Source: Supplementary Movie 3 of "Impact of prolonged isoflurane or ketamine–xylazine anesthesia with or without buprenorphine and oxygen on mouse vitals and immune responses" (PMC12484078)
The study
The authors compare long anesthesia protocols in mice, asking how each affects vital signs and the immune response to an inactivated influenza vaccine, including how immune cells move in the lymph node.

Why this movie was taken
It shows B cells in the surgically exposed popliteal lymph node of living mice, about 2 h after vaccination in the footpad, by two-photon microscopy. Three panels, one protocol each: KX (ketamine–xylazine), KXO2 (the same plus oxygen), Iso (isoflurane, with buprenorphine given beforehand). Transferred cells were B cells (CMTMR orange dye), T cells (GFP) and neutrophils (ECFP); macrophages were stained with anti-CD169 (far red), and collagen gives second-harmonic signal. The display colours are not explained: red lines are probably manual B cell tracks and white probably CD169; what green and blue show is unsure. 40 µm stacks every 30 s, about 30 min. Scale bars 50 µm.

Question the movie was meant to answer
How do B cells move (speed and straightness of path) under each protocol, and do the protocols differ?

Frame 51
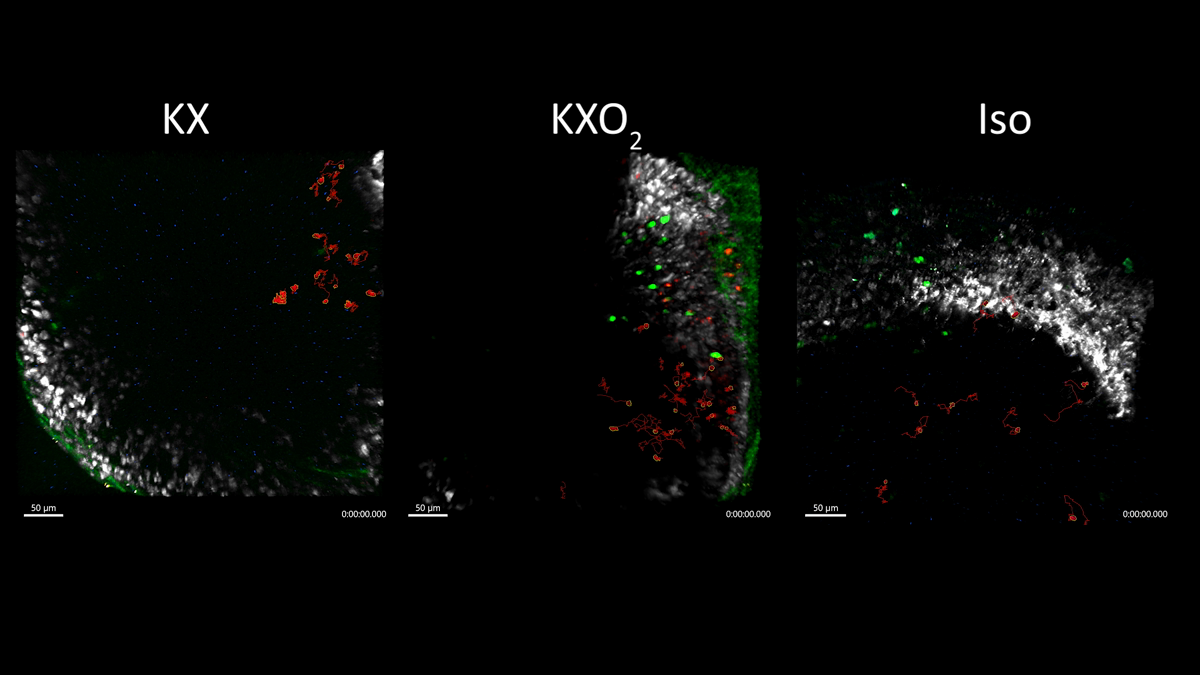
The popliteal node filters lymph draining from the footpad, so about 2 h after vaccination its macrophages have probably met inactivated influenza. CD169+ macrophages, probably the source of the dense cellular band in each panel, line the sinuses; in other studies they trap lymph-borne virus and relay antigen to B cells [PMC6413714]. Beside this band in KX and KXO2 lies a fibrous sheet, probably capsular collagen. The dark interior is not empty: it is packed with unlabelled host lymphocytes and stroma, and only the few transferred cells show.

Follicular B cells normally crawl in a meandering search, at about 8 µm/min in other popliteal nodes [PMC9627044], guided by CXCL13 and stromal networks. The experiment asks whether anesthesia, perhaps through oxygen supply, temperature or lymph flow, alters that search.

At clock zero no cell has yet moved on screen, but the tracks appear to be drawn in full, so they preview the recording. B cells in KX have mostly folded paths about 10–45 µm across. Those in KXO2 are mixed: many are knots beside the macrophages, while a few are open, including one almost straight path into the interior. Most in Iso are extended, and two lie against the macrophages. Since the sampled regions differ, this is only a hint of a protocol effect.

The bright rounded cells in KXO2 and Iso could be T cells or neutrophils. In Iso two of them carry a second emission that the others lack, as tracked neutrophils do in the companion neutrophil movie, so these two are probably ECFP neutrophils and the rest GFP T cells. KXO2 shows no such second signal, so its cells stay unidentified.

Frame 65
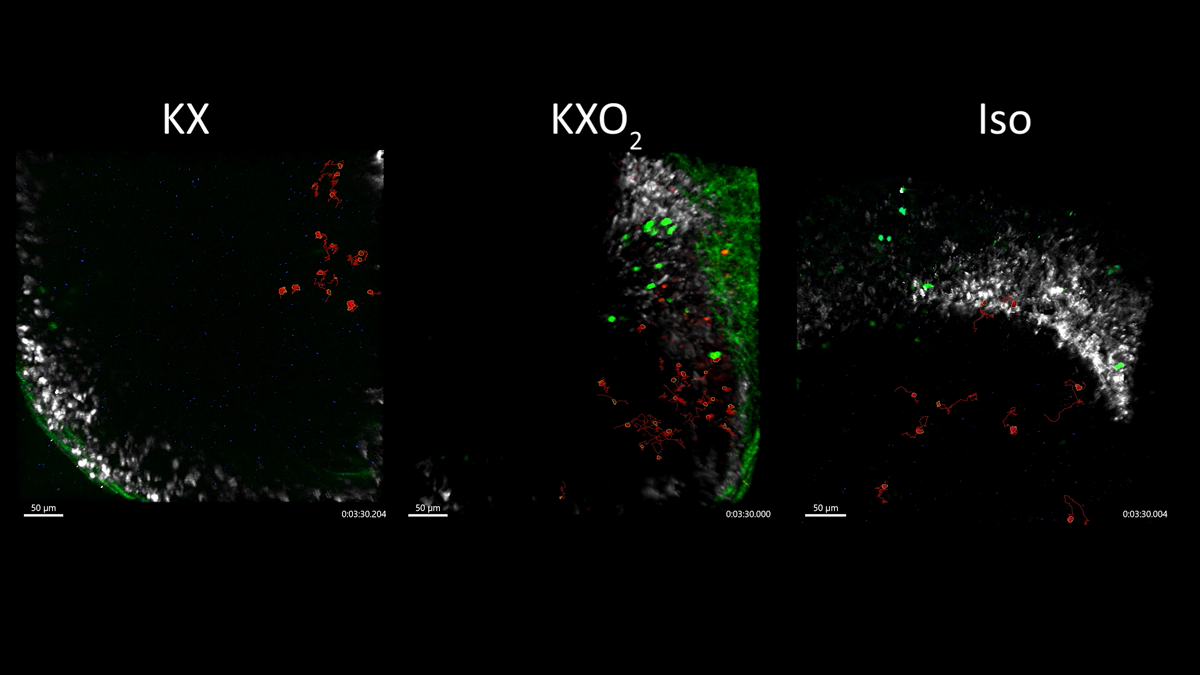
B cells under all three protocols are mostly making short, local moves: over 3.5 min most tracked cells shift by roughly a body length or less, while the drawn paths stay unchanged, confirming they were plotted in full. Two KXO2 cells on the inner side of the group do more. Each covers about 18–20 µm, roughly 5 µm/min, one crawling almost straight toward the node interior and the other inward from the edge to join the tangle. Crawling B cells normally pause and turn often, so this interval is too short to rank the protocols. In KXO2, several untracked dye-bright cells near the capsule barely move; they could be arrested or damaged B cells, or phagocytes holding dye.

The clearest change involves the other labelled cells. Beside the KXO2 macrophages, a few bright cells become a tight group of about four. In Iso, some cells shift by about 10–20 µm, and one, without the second emission and so probably a T cell, appears in the macrophage band at about 2.5–3 min. These moves fit cells crawling along the sinus region. However, capsular fibres in KXO2 also sharpen, probably because the node moved relative to the imaged stack, so some cells may simply have entered it.

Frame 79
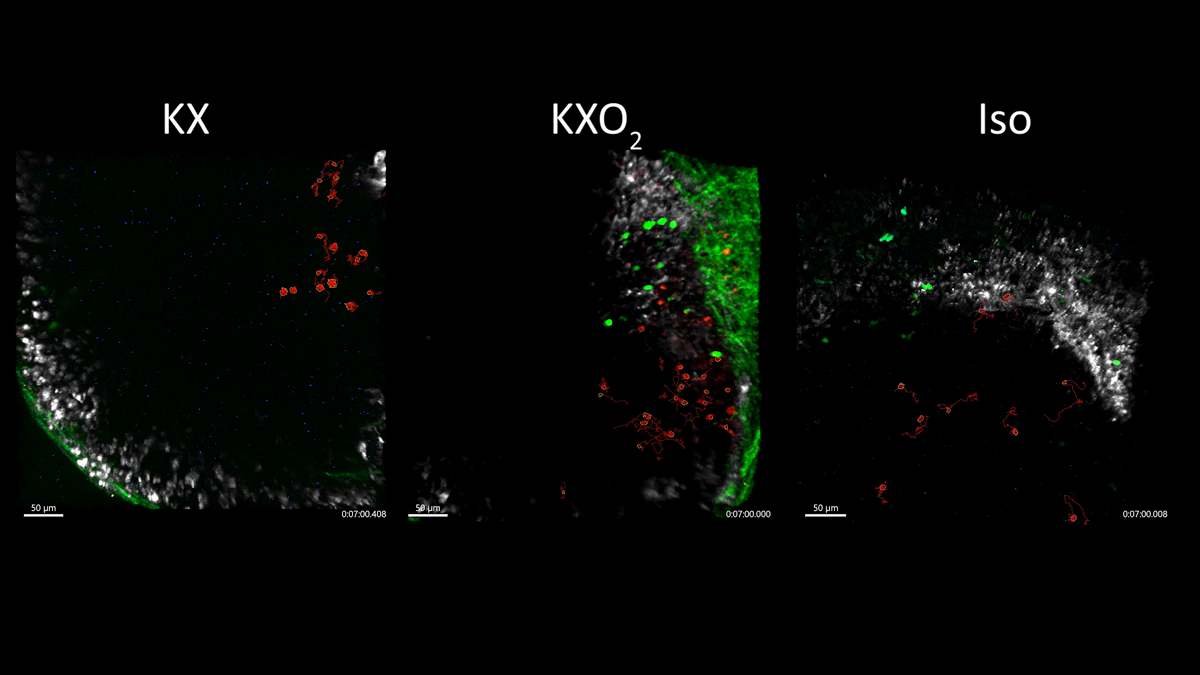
B cells differ sharply from one another within a single node. One KXO2 cell finishes a nearly straight run toward the interior, about 40 µm since the start at 5–6 µm/min, and a second has crossed a similar distance into the tangle, while most of their neighbours shuffle within a body length. In Iso, the B cell nearest the macrophage band and one farther along each advance about 20 µm and two others about 15 µm. In KX nearly all stay within about a body length. The slower, more confined crawling therefore fits KX and most of KXO2, but not every KXO2 cell.

In KXO2, most of the isolated labelled cells beside the macrophages hold position for the whole interval. T cells in other lymph nodes crawl at around 10 µm/min and would have left such spots, so these are probably adherent cells, such as arrested neutrophils or T cells, or phagocytes holding label. The group of about four instead rearranges into a short row, so its cells are still moving. The dye-bright cells over the capsule stay in place.

The Iso labelled cells still change shape and regroup, so some appear motile. CD169 signal falls in KXO2 and Iso, and slightly in KX. A depth shift or fading of the injected antibody dye is likelier than macrophage death, which others report 12 h after influenza vaccination [PMC6413714].

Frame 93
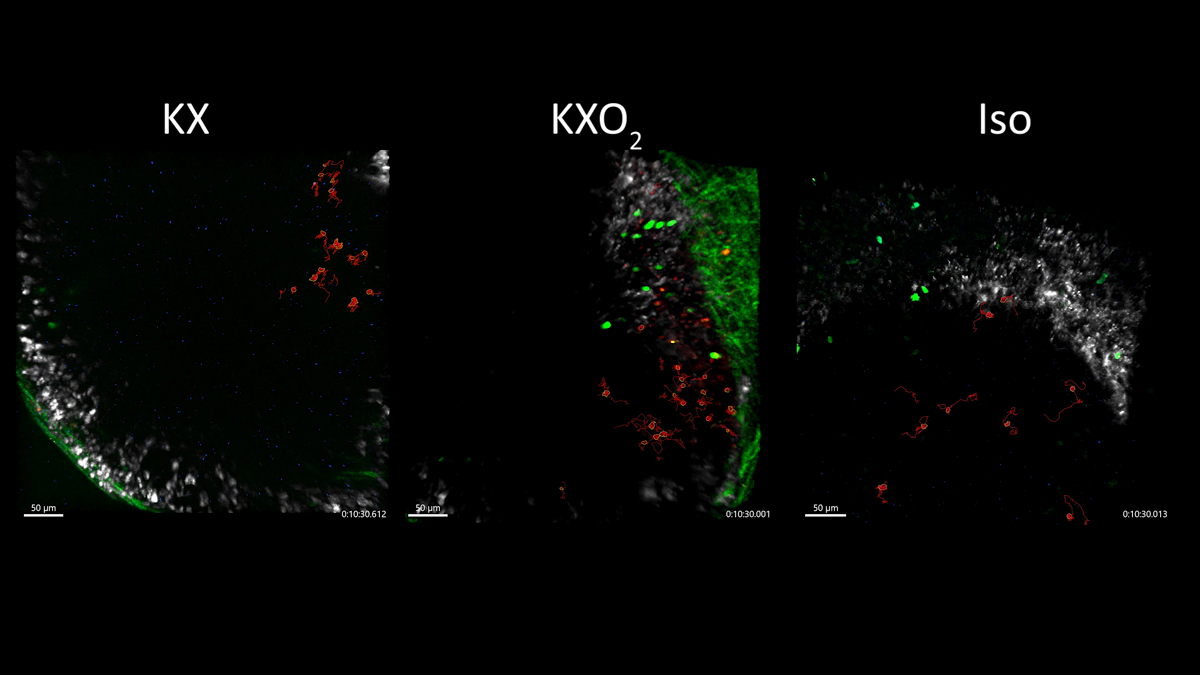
The labelled cells beside the KXO2 macrophages divide into two behaviours. At about 8.5–9 min one cell separates from the row and moves 10–15 µm away over the next two minutes, while its three neighbours stretch and align end to end. The isolated cells nearby barely shift, nor does the one dye-bright cell still clear over the capsule; its fainter companions have faded, probably by changing depth. The row therefore contains live cells that change shape, probably T cells or neutrophils that alternate between arrest and crawling. Because the isolated cells stayed put, node drift cannot easily explain the departure.

In Iso, labelled cells also shift and regroup along the inner edge of the macrophage band. These lack the second emission, so they are probably T cells, though some may enter from other depths.

Tracked B cells stay mostly within a body length in KX and KXO2, but one KXO2 cell goes on crossing the tangle, about 27 µm in 3.5 min. Iso B cells keep edging along their paths, several by 10–15 µm. Some markers vanish, in KXO2 as the straight runner reaches the end of its path and in KX and Iso around 8.5 min, probably because tracking ended or the cells left the stack.

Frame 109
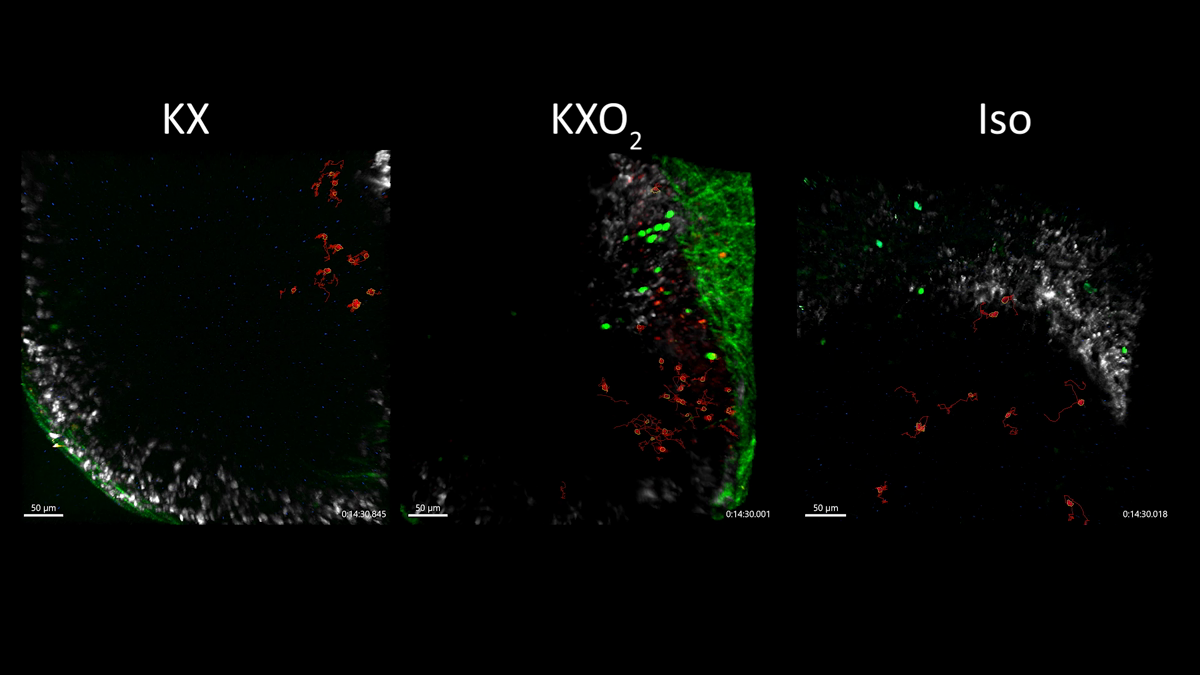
Labelled cells are gathering beside the KXO2 macrophages, so the row is a changing site of crawling and arrest. The cell that left it earlier fades by about 12.5 min, probably by changing depth. A different cell brightens nearer the capsule around 11–11.5 min and heads toward the row, covering much of the distance after 13.5 min at roughly 10 µm/min. Another slides about 20 µm in from the opposite side and settles against it, leaving four cells aligned and one alongside. Neutrophils drawn by a local chemoattractant could converge like this, as could T cells sharing a vessel or stromal fibre; a few cells cannot show a swarm. Isolated neighbours stay put, which argues against tissue drift.

B cells in Iso are now clearly travelling. One covers about 35 µm along its path, mostly between 10.5 and 13.5 min at around 10 µm/min, and then stops. The cell nearest the macrophages advances about 20 µm before pausing, and the one deepest in the node starts to move at about 12 min, gaining about 17 µm. Nearly all KX and KXO2 cells stay within a body length or two, so this interval supports freer crawling in the Iso field. A B cell marker appears among the upper KXO2 macrophages, where a track begins or a cell enters the stack. Changes among Iso's labelled cells are too intermittent to distinguish crawling from depth shifts.

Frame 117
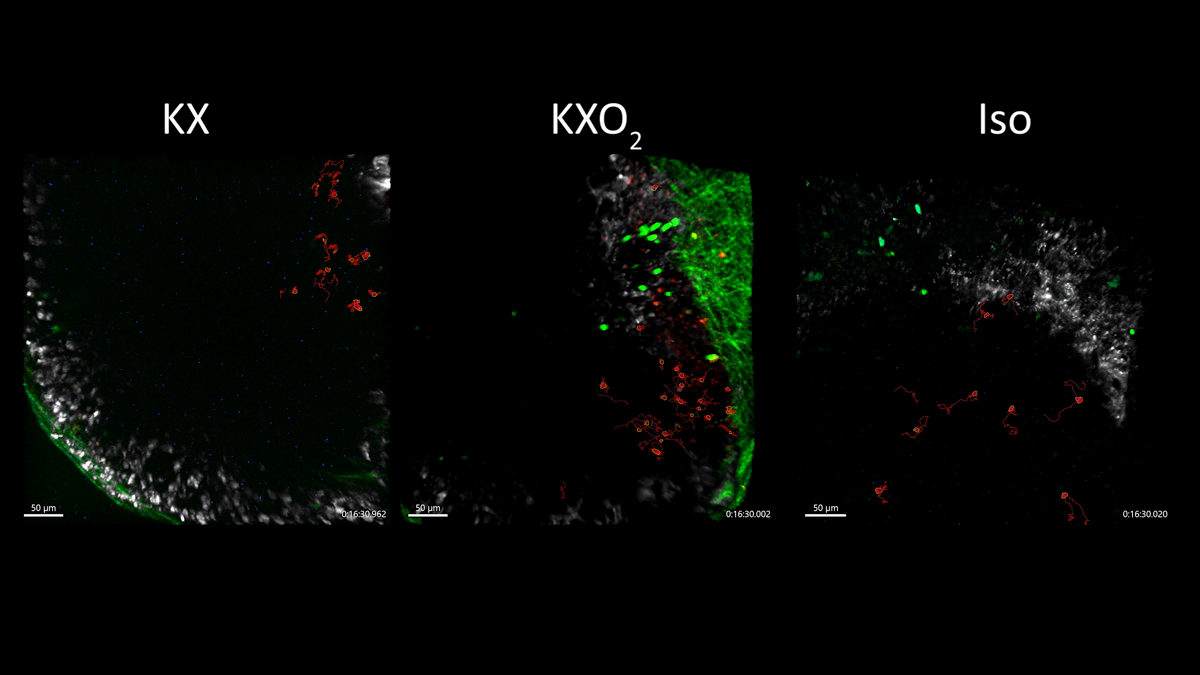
The labelled cells beside the KXO2 macrophages are now docking rather than travelling. The cell that approached from the capsule side reaches the row by about 15 min and then stays at its end. Together, about five cells form a chain roughly 60 µm long, with one alongside. Within it, cells stretch and change spacing, and by 16.5 min two near the inner end bunch into a broader clump, so they remain active while the group holds its place. Slowing on contact suggests adhesion or a shared physical guide, such as a vessel or stromal fibre; a local attractant is also possible. No further recruits arrive, so this is not an expanding neutrophil swarm.

A cell with mixed signal appears over the capsule only at the end, probably from another depth. In Iso, a labelled cell at the outer macrophage edge shifts about 20–25 µm after 15.5 min, possibly by crawling.

Tracked B cells in KX and KXO2 make small local moves. In Iso the deepest B cell keeps climbing toward the macrophages, about 12 µm in 2 min, or 6 µm/min, while two of its neighbours shift about 10 µm. The contrast between fields therefore persists, weakly.

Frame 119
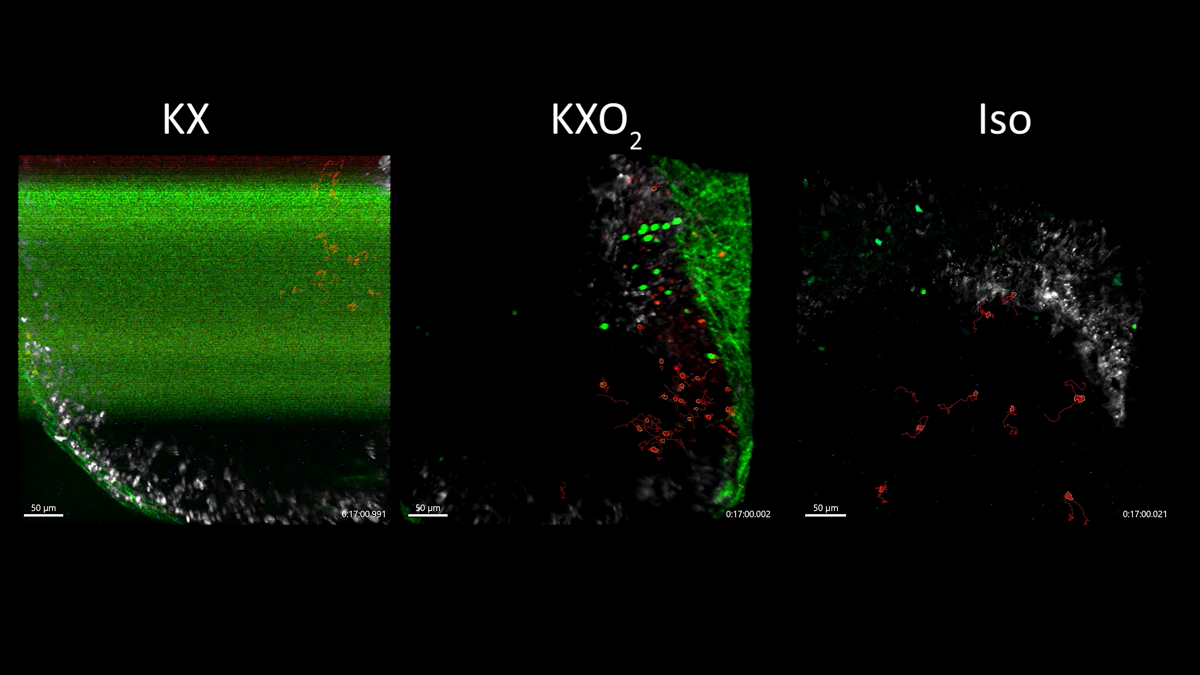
The system itself shows no resolved new behaviour in this half-minute. The sudden brightening across KX is not T cell activation or a calcium-like wave: it fills cell-free and cell-rich tissue alike and ends abruptly across the node, as expected if stray light reached the detectors during scanning. The macrophage band and capsule persist beneath it, and the B cell paths are unchanged.

In KXO2, the labelled cells remain lined up beside the macrophages, but the clump at the inner end now resolves into separate, rounder cells. Isolated neighbours show no matching change: some look rounder and others slightly longer, and none moves. The separation could be real loosening between cells or a small depth shift; the mixed-signal cell over the capsule dims without moving, which favours some shift in depth. The group's persistence still supports adhesion or a common guide.

Tracked B cells in KXO2 and Iso barely move, which adds nothing to the protocol comparison.

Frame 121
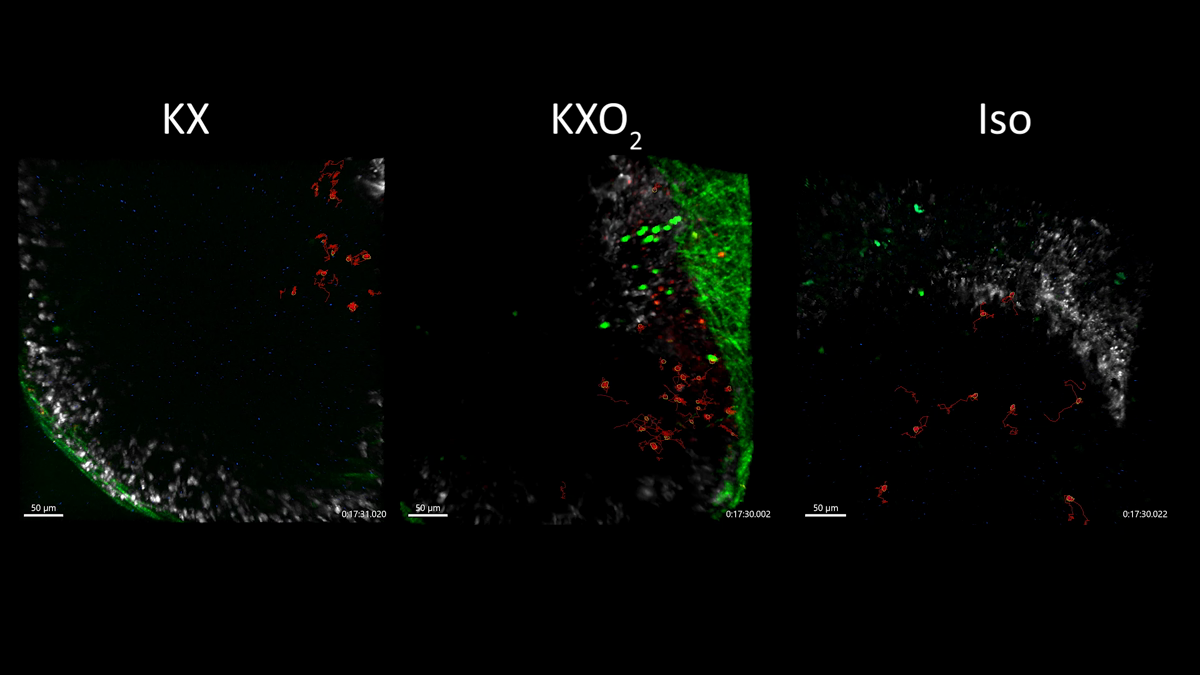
The KX node returns to its earlier appearance within one 30 s step. Its macrophage band, capsule and compact B cell tracks are all back in place, so the brightening left no visible cellular response. This supports stray light as the cause. The pinpoint specks across the KX interior are much smaller than a neutrophil and are probably detector noise.

In KXO2, the labelled cells beside the macrophages keep their row. Some of its cells lengthen again, others do not, and the isolated neighbours show no common change of shape. The mixed-signal cell over the capsule brightens at exactly its earlier position, as a stationary cell near the edge of the imaged depth would if small tissue movements, perhaps from breathing or pulse, carried it in and out. Shape or contact that lasts a single 30 s step is therefore poor evidence of activation here, though the row's persistence still fits adhesion or a common guide.

Tracked B cells show no clear displacement beyond small local shifts under any protocol, so the comparison is unchanged.

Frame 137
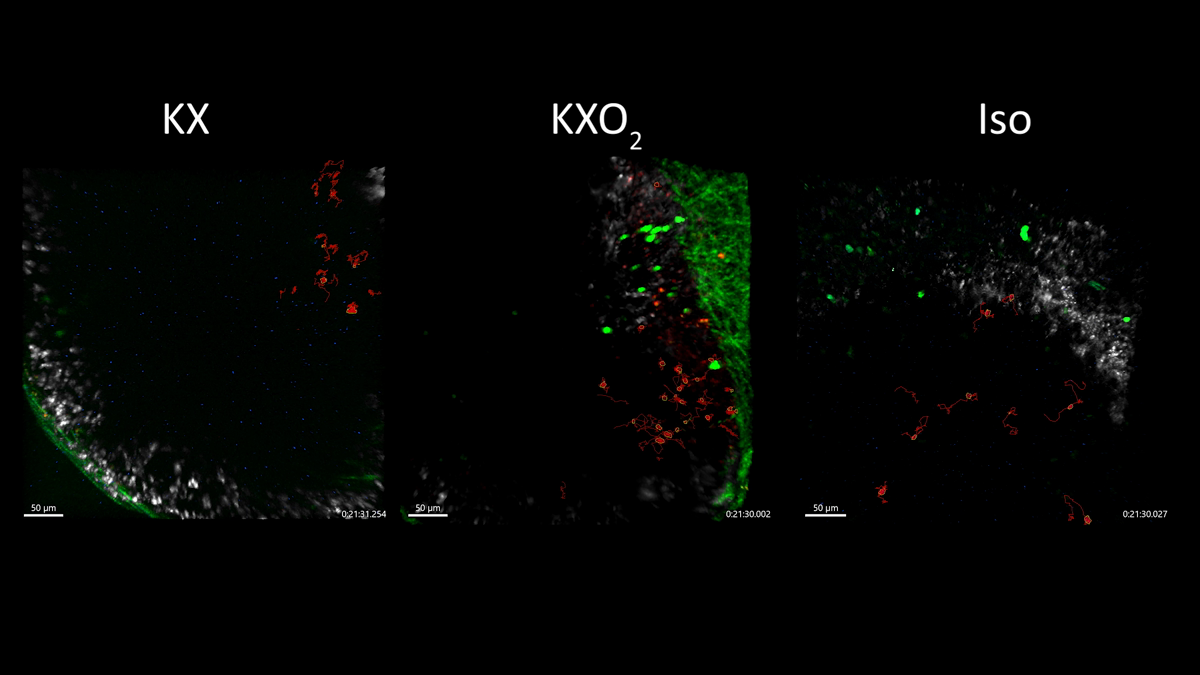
The deepest tracked B cell in Iso has turned round. After its climb toward the macrophages it hesitates near the turning point, then from about 18.5 min runs back into the deeper tissue on a separate branch of its path. It covers roughly 30–35 µm at about 8–10 µm/min and ends close to where it started. Such a reversal is what a searching B cell does: it probably follows the stromal network outward and back, so its speed is high but its net progress small. The other Iso cells shift about 5–13 µm. KX cells stay local, while in KXO2 two or three cells cover about 17–22 µm. One cell cannot establish a protocol effect.

The KXO2 row still holds beside the macrophages, with cells respacing and bunching centrally. A labelled cell at the capsule edge, beside the B cells, becomes bulkier and shifts about 10 µm, so it may be motile or joined by another cell. In Iso, a labelled cell stays at the outer macrophage edge from about 18.5 min, and a large bright cell or touching pair appears outside the band at about 20.5 min, by crawling or from another depth. CD169 signal keeps falling in all three nodes while the tissue outline holds. Dye fading, a depth shift and macrophage loss cannot be separated here.

